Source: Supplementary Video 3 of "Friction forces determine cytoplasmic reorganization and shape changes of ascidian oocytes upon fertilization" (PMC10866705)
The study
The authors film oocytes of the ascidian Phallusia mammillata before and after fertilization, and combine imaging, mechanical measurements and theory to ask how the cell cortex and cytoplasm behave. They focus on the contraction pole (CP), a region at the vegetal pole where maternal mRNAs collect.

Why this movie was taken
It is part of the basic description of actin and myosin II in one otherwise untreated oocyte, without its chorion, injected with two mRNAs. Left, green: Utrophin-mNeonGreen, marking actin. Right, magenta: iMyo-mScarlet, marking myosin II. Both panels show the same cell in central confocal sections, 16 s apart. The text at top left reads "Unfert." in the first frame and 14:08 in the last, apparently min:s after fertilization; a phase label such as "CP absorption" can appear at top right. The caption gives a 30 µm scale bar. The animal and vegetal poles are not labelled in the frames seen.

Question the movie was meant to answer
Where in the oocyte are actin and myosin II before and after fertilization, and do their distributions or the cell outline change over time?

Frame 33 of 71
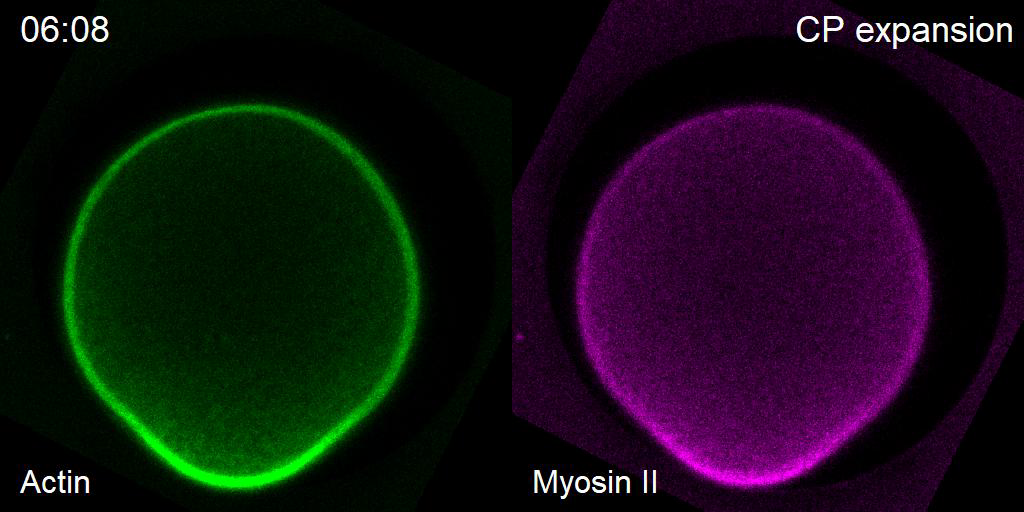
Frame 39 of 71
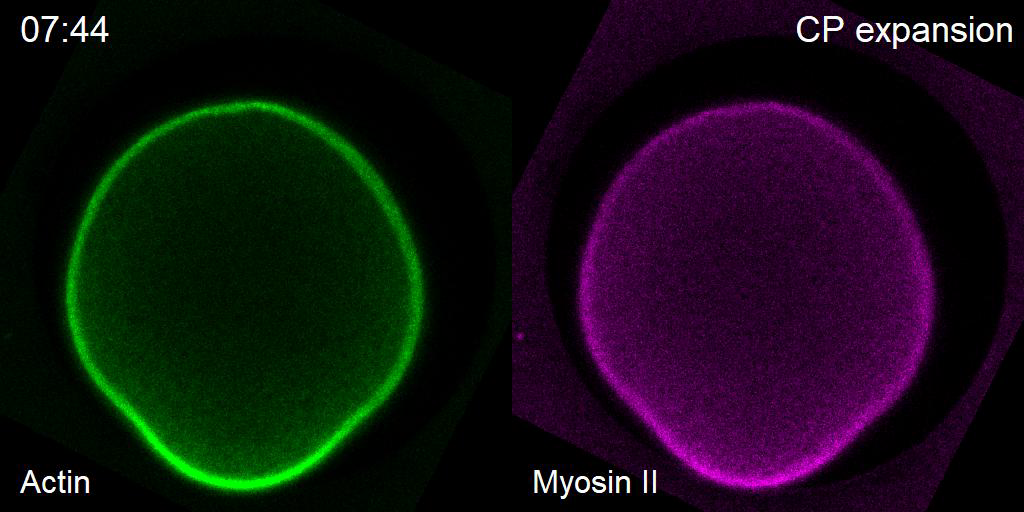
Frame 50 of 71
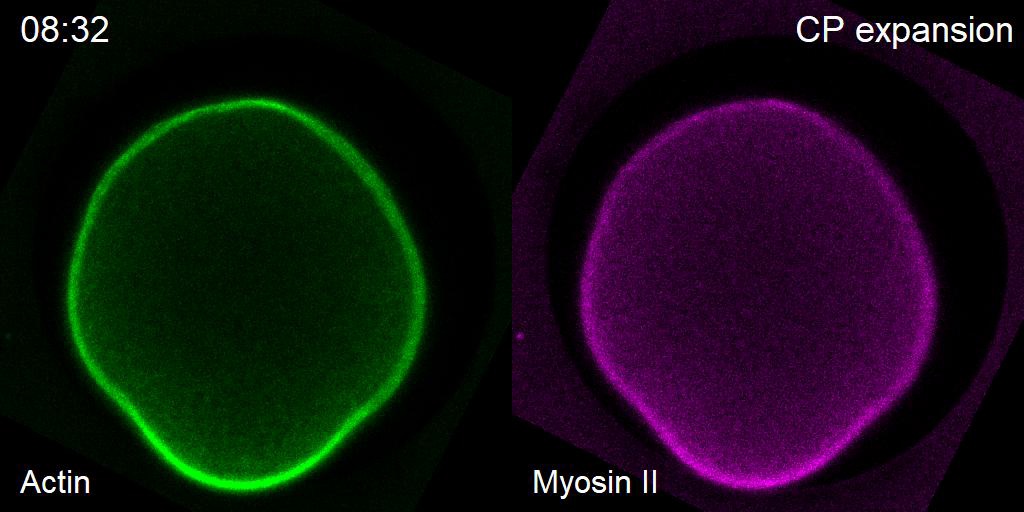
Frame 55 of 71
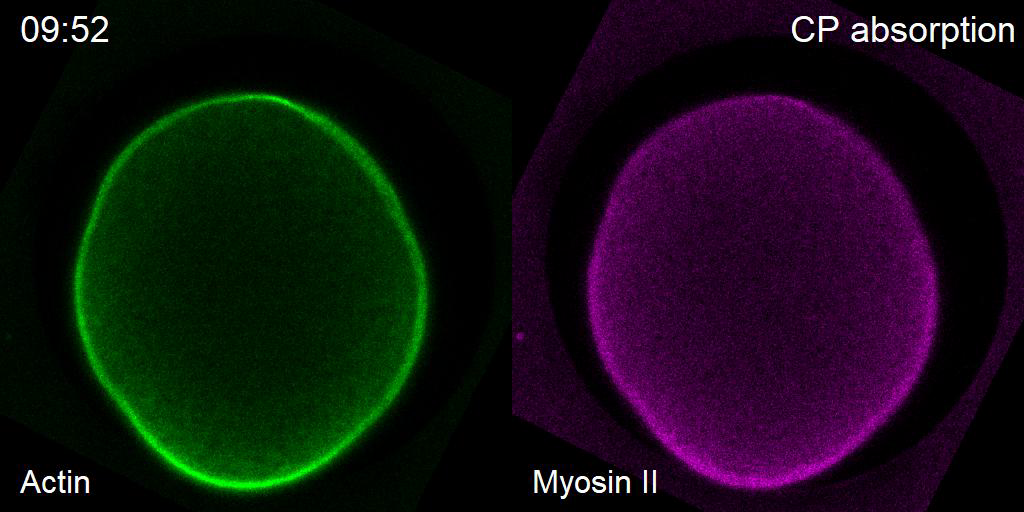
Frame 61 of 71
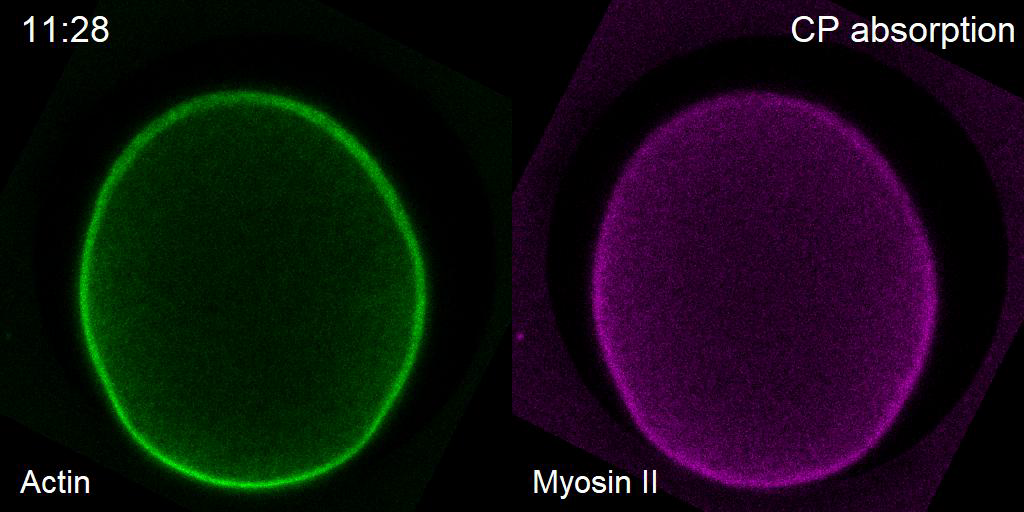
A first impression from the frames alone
A transient actin and myosin II focus forms at the animal peak and disperses without a visible polar body. Seen: a short stretch of animal cortex, slightly to one side of the top, gains both Utrophin and myosin II, is strongest near 09:04–09:20, and is gone by about 10:24. The cell forms a small peak there, with no pinching in this section. Established: a meiotic spindle near the cortex can induce an actomyosin cap before polar body emission. Inference: this is probably the response to the meiosis I spindle, with the polar body out of plane, but an aborted or spindle-independent contraction is also possible.

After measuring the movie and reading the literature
A brief actin–myosin patch at first polar body time
In one egg, about nine minutes after fertilization, a small patch of the surface at the top briefly becomes brighter in actin, and more weakly in myosin, while the surface bends into a blunt peak; this is probably the egg budding off its first polar body just outside the imaged slice, which was not tested.

The cause of this event is untested: there is no DNA or spindle label and no z-stack for this egg, and the one comparable movie does not repeat the focus (SV7).

What is seen, in one egg, is modest. A short piece of animal cortex stands 31% above its flanks in actin at 09:20 and is level with them by 10:24, staying about 10 degrees to one side of the top. Myosin II is about 20% higher at the same place, only two to three standard deviations above the variation of the side cortex. The outline sharpens into a blunt peak there and relaxes.

The spot looks more dramatic than it is. The band narrows, so peak brightness doubles while the integrated signal rises by only about a quarter in both channels. Equal integrated excesses occur elsewhere on the cortex, and the fading comes with a wider dimming of the animal half. Frames 41 to 49 are one frozen time point.

The likeliest cause is first polar body emission just out of the plane. A polar body forms between about 05:20 and 09:36 in 4 of 4 untreated or DMSO, uncentrifuged eggs. The first movie is the closest match: a corner at the animal pole at 08:32 and a blurred, out-of-focus polar body by 09:36. The myoplasm movie shows a haze at 08:32 and a clear body by 09:36. The other two eggs bud earlier, so the event here is late for them. This section lacks the unfertilized actin patch seen at the pole in two other movies, which suggests that it misses the spindle. No polar body is seen in this egg to 14:08, so failure to emit one cannot be excluded.

The proposed nocodazole test would not be clean. The one nocodazole egg throws up a large animal protrusion at about 04:16 to 08:32, which sinks back with no visible polar body. Chromosomes remain in that drug, so a response does not show independence from them.

The source paper reports the unfertilized actin patch and mentions polar body extrusion, but its displayed time points and hemisphere averages skip this event. The nearest paper opened describes an actin cap at the polar body site of this species in meiosis II; chromosome-induced actomyosin caps are known in mouse (abstract only). What is left is a faint two-colour view of ordinary meiosis in one egg.

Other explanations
(a) Mainly a focus or geometry effect where the cortex is curved and perpendicular to the section: 13% as the whole explanation. For: band narrows, peak doubles while integrated signal rises about 26%; equal integrated excesses elsewhere. Against: both channels rise and the outline peaks at the same place. It certainly contributes. (b) Failed polar body in this injected egg: about 7%. For: none seen to 14:08. Against: the body is out of focus in SV1 too. (c) Animal contraction independent of the spindle: about 5%. In SV2, 1 of 1 nocodazole egg raises a large animal protrusion (about 04:16-08:32) that regresses without a visible polar body. Chromosomes remain in that drug, so this cannot separate a chromosome signal from none, and spindle loss in that egg was not seen directly. It does weaken the first reader's proposed nocodazole test as a clean refutation.

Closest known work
Nearest opened: PMC7760350 (passages): Phallusia mammillata; an actin cap (phalloidin, LifeAct) around the PB1 midbody remnant prefigures PB2 outpocketing. Same species, actin cap at the polar body site; differs in being meiosis II and, in the passages read, with no live myosin. Left as new: only a live, two-colour view of a weak actin and myosin enrichment at about the time of PB1, in one egg. PMC10866705 is the source paper (opened in passages and figures). Not opened, abstract only: PMC3179692 (mouse; chromosomes induce an actomyosin cap and ring and polar body extrusion); PMC10569601 (C. elegans meiosis I actomyosin remodelling).

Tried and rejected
Repeated frames: 41-49 are duplicates, lengthening the event on screen but not creating it. Hidden polar body at high gain: none found. Integrated-signal test for sharpening: partly explains the spot. Search for equal excesses elsewhere: found on the integrated measure, so the 9.4 SD score of the raw window overstates uniqueness. Repeat of the focus in SV7: not found. My first crops missed the top of the cell and were not used. SV9 (centrifuged) gave no usable view of the spindle pole. A weak later actin brightening at 0-4 deg near 13:52 is too brief to interpret.

